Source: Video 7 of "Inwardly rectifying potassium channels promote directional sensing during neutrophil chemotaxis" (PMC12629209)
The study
The authors image neutrophils in living zebrafish larvae, and human and mouse neutrophils in culture, and use drugs, genetics, voltage sensors and light-gated channels to ask what membrane potential does in cell migration.

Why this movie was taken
It is one of a set in which light is aimed at different parts of a migrating neutrophil. The fish is Tg(lyzC:CoChR-mCherry), whose neutrophils express CoChR, a light-gated channel that lets in cations, mainly sodium, and is used to depolarize the membrane. The greyscale signal is taken to be the mCherry tag, which shows the cell. The neutrophil is migrating spontaneously in the head mesenchyme. A box marks the frame and the pseudopod chosen for stimulation; the methods give a 445 nm laser with a 3 s exposure. Single panel, spinning-disk confocal z-series, about 10 s between frames; the printed clock runs from 00:00:00 to 00:06:23. Scale bar 10 µm.

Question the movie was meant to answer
How do the cell's protrusions and movement compare before and after light is applied to one pseudopod?

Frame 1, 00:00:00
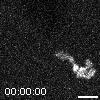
A single neutrophil is crawling through the head mesenchyme of a living larva, and the CoChR-mCherry tag shows its outline. A neutrophil in tissue normally advances by Rac- and PI3K-driven actin assembly, which pushes out pseudopods at the front, while RhoA and myosin II contract the rear. Competing pseudopods are common, and the one that wins sets the direction. Potassium efflux normally keeps the membrane interior negative. CoChR lets sodium in when lit, so light on one pseudopod should depolarize the cell there. Because voltage spreads across so small a cell within milliseconds, a local response could also reflect local ion entry; this movie cannot measure either.

No stimulation box is visible yet, so this is the baseline. The neutrophil is stretched to over 20 µm and split into several extensions. A dim, slender process about 10 µm long reaches from the body through a narrow neck, and the opposite end of the brighter body forks into two short, blunt lobes. The dimness of the process probably means it is thin. It could be an exploring pseudopod or a trailing tail, and one frame cannot say which; the direction the body moves next will decide.

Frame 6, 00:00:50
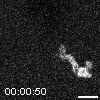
The neutrophil is beginning to commit to its slender process, which now looks more like an exploring front than a trailing tail. The tip has split: a new lobe emerged within about 10 s and grew roughly 3 µm away from the original branch, which stays faint and has not advanced. Such tip splitting is usual when separate patches of Rac-driven actin assembly compete, though actin is not labelled here.

Behind the tip, the narrow neck has widened and the shaft brightened, most clearly in the last 10 s, while the bright bulge at its base thinned out. Cell contents and membrane are probably moving forward into the process. At the opposite end, the lower lobe has pulled in by about 2 µm, consistent with myosin II contraction there, but the upper lobe persists, so the rear is not fully resolved. No stimulation box has appeared, so this branching and shift are spontaneous baseline behaviour.

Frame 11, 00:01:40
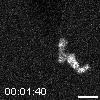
The neutrophil has now committed to the slender process as its front: the bulk of the cell has followed it, and the rear is resolving into a single tail. For about 40 s the leading tip barely advanced while the region behind it broadened. By the next frame, at 00:01:40, the upper branch was about 3 µm longer, and the lower side of the fork had filled into a blunt second lobe. The front is therefore still split, probably with two patches of Rac-driven actin assembly sharing it.

The bright cell body first rounded up at the rear, then shifted about 4-5 µm into the shaft, more than half of it in the last frame step, leaving a thin, bent tail. The lower rear lobe was absorbed while the upper one persists as the tail tip. In that last step the whole cell moved about 2.3 µm, roughly four times its usual 10 s shift. Myosin II contraction pushing contents forward or release of a rear adhesion could cause such a surge, but front and rear jump together, so the real gap between these two frames may also be longer than the clock shows. No stimulation box has appeared, so this is all spontaneous.

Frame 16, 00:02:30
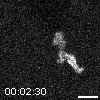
The neutrophil is now choosing between its two front branches, and the upper one is gaining. Its tip advanced about 3 µm and broadened to about 6 µm. On the way it split at 00:02:00 into two small lobes; within 10 s one led while the other lagged as a shoulder, and by 00:02:30 they had filled into one broad head. The lower branch neither advanced nor shrank, keeping about the same width and mCherry signal, so it is stalled rather than withdrawn. Competition for Rac-driven actin assembly or for membrane probably underlies this.

The rear is following slowly: after 00:02:00 the hooked tail straightened and shortened by about 2 µm, consistent with myosin II contraction and adhesion release. The bright body, however, has not passed the fork, and a dim, narrow neck joins it to the head. The nucleus or surrounding tissue may be holding it back, or the fork may not be fully resolved. No stimulation box has appeared, so all this remains spontaneous, showing that pseudopods split and compete without light.

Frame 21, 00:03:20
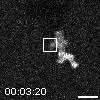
The neutrophil's front has stalled and re-split, and one of its new side pseudopods is now the target for light. The upper head made no lasting advance; it thinned toward its tip while, from 00:03:00, a faint lobe emerged from its flank, reaching about 2-3 µm out by now. A smaller shoulder bulges from the opposite side. The upper branch I described as gaining has therefore not settled the direction, probably because new patches of Rac-driven actin assembly are competing with it.

The rear kept moving: the tail shortened by about 3.5 µm, spread through the whole interval, and rounded into a knob. The fork and the neck to the head brightened and widened, consistent with myosin II contraction driving contents forward, although the lower branch also filled slightly and persists.

The box appears only now, around the flank lobe. This lobe formed before stimulation, so it is spontaneous; any effect of CoChR-driven sodium entry must be judged from what follows.

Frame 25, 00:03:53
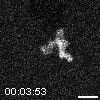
The lit pseudopod is becoming a major front while the neutrophil draws in its tail and its competing lower branch. The box is gone by 00:03:23, matching the 3 s exposure, but the cell changed shape more across this step than in a usual 10 s, so the real gap was probably longer. The rear changed most in it: the tail drew in about 2.5 µm of its total 4 µm, and the lower branch began to vanish, mostly absorbed by 00:03:33, probably through continuing myosin II contraction.

The flank lobe first broadened, then surged about 2.5 µm between 00:03:33 and 00:03:43. It now reaches roughly 8 µm from the shaft, with a wider tip on a narrow stalk, and its tip slowed in the last 10 s. Growth following the light fits CoChR cation entry and depolarization favouring Rac-driven actin assembly there, but the lobe was already emerging. Before light, branch tips gained at most about 1.8 µm in 10 s, apart from the larger whole-cell step at 00:01:40. The surge is thus fast for this cell, though one step cannot establish a light effect.

Cell contents collected where the lit pseudopod joins the shaft. The upper head narrowed but still crept forward about 1 µm, so the direction is still contested.

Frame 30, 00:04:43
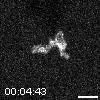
The neutrophil is now favouring the lit pseudopod as its front, although most of the cell body has not yet entered it. The pseudopod gained about 4 µm, mainly in steps around 00:04:13 and 00:04:33 with a pause between, and now reaches about 12 µm from the shaft. Such stepping could reflect successive bursts of Rac-driven actin assembly, or local resistance from the tissue.

This growth continues 80 s after a 3 s exposure, whereas CoChR normally closes within a fraction of a second after light-off. If light helped start it, positive feedback among Rac, PI3K and actin probably sustains it; a spontaneous pseudopod could persist the same way.

The unlit upper head drew back by only about 1 µm after 00:04:13, so it is losing ground but has not been eliminated. The tail shortened by about 2 µm and dimmed as mCherry signal concentrated at the branch point and along the lit pseudopod, consistent with myosin II contraction moving contents forward.

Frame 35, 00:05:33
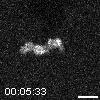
The neutrophil has now resolved its direction in favour of the lit pseudopod, drawing in the competing head and moving much of its contents into the new axis. The pseudopod advanced about 6 µm, roughly half of it in the step from 00:04:53 to 00:05:03. In the same step the tail lost its knob and shortened by about 2.5 µm. Rear release and myosin II contraction may have helped the front advance, alongside actin assembly there. But the whole cell shifted about 2.5 µm, over four times its usual 10 s move, as it had at 00:01:40; the real gap may be longer than the clock shows, so the two changes cannot be called simultaneous. The tip then slowed and broadened.

The unlit head retracted by about 3 µm, mostly by 00:05:13, and merged into a rounded rear mass. The neck into the pseudopod filled at 00:05:03, then thinned again as a second mass gathered ahead of it. The part behind the neck fell from about 70% to 40% of the cell's mCherry signal, so the rear is emptying but has yet to pass through.

The cell has thus turned along the lit pseudopod, as expected if depolarization favoured that front. However, branches also competed before the light, and there is no unlit control here.

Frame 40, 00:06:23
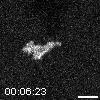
The neutrophil has now pulled most of its rear contents into the axis set by the lit pseudopod, but its front has stalled and is branching again. The rear mass emptied gradually, from about 40% to 20% of the cell's mCherry signal. Its outline slimmed from 00:05:53 into a narrow taper that merged with the mass ahead by 00:06:23, so most of the rear has finally passed through. The hooked tail straightened and, in the last 10-20 s, shortened by about 1.5 µm, consistent with myosin II contraction and adhesion release.

The lit pseudopod's tip gained nothing and drew back by roughly 1 µm. A small spur rose beside it at 00:06:03 and partly withdrew, and a new blunt lobe pushed about 2.5 µm from the opposite flank, out of the central mass, mostly in the last 20 s. The lobe could be driven by new Rac-driven actin assembly, or by arriving contents bulging outward.

The single 3 s pulse was thus followed by a turn lasting at least two minutes, but not a permanent front. Spontaneous branching before the light, and one cell without a control, leave causation unproven.

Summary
A neutrophil migrates by letting actin-driven pseudopods compete at the front while myosin II contraction and adhesion release bring up the rear. mCherry shows only the cell's shape here, so actin, myosin and voltage are inferred. From 00:00:00 to 00:03:20, without light, this neutrophil turned a slender process into its front, moved its body into it by 00:01:40, and kept splitting the tip. At 00:03:20 the box marked a faint flank lobe that had emerged from about 00:03:00. The cell then absorbed its lower branch, mostly by 00:03:33, and extended the lit pseudopod in steps to about 12 µm from the shaft by 00:04:43. The unlit upper head held on, then retracted mostly between 00:04:53 and 00:05:13. The rear emptied gradually into the new axis. By 00:06:23 the cell lay along that axis with a tapered tail, its front stalled and branching again.

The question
Partly. Before light, the upper branch led from 00:01:40 but kept splitting, and the lower one persisted beside it. Afterward, the lit pseudopod became the dominant front and the competitors were withdrawn (00:03:53 to 00:05:33; compare 00:03:20, 00:04:43 and 00:06:23). It pointed nearly at a right angle to the upper head, and the body's path turned by about 50°. The leading tip gained about 3 µm/min on average before light and 6-7 µm/min from 00:03:20 to 00:05:33, then stalled, giving 4-5 µm/min overall. Before light, tips matched the faster rate only in bursts of about 30 s. The body as a whole moved no faster, about 3.5 µm/min before and after. This is consistent with depolarization making one front persist. It does not prove it: the lobe was already growing, branches also competed without light, voltage was not measured, and there is one cell with no unlit or CoChR-negative control.

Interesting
1. The two unlit branches were lost at different times: the lower within about 15 s by the clock, the upper head only after about 90 s. Membrane supply, tension or adhesion may decide which competitor goes first. Moderately sure of the order, unsure of the cause; test with membrane-tension and Rac or PI3K reporters across many cells.

2. The rear drained through the neck without a clear stall: its share of the mCherry signal fell from about 70% at 00:04:43 to 40% at 00:05:33 and 20% at 00:06:23. Contents may flow steadily through the neck rather than wait for one plug such as the nucleus. Fairly sure of the gradual transfer, unsure where the nucleus is; test with a nuclear label and a tissue marker.

3. Front and rear jumped together in three steps: 00:01:30 to 00:01:40, the light step, and 00:04:53 to 00:05:03. Each moved the cell about three to five times its usual 10 s shift, and they fall ten or eleven frames apart. Pauses between imaging runs, hidden by the clock, are as likely as bursts in which rear release drives the front. Sure of the jumps, unsure of the cause; test with acquisition timestamps, then faster imaging of myosin and actin.

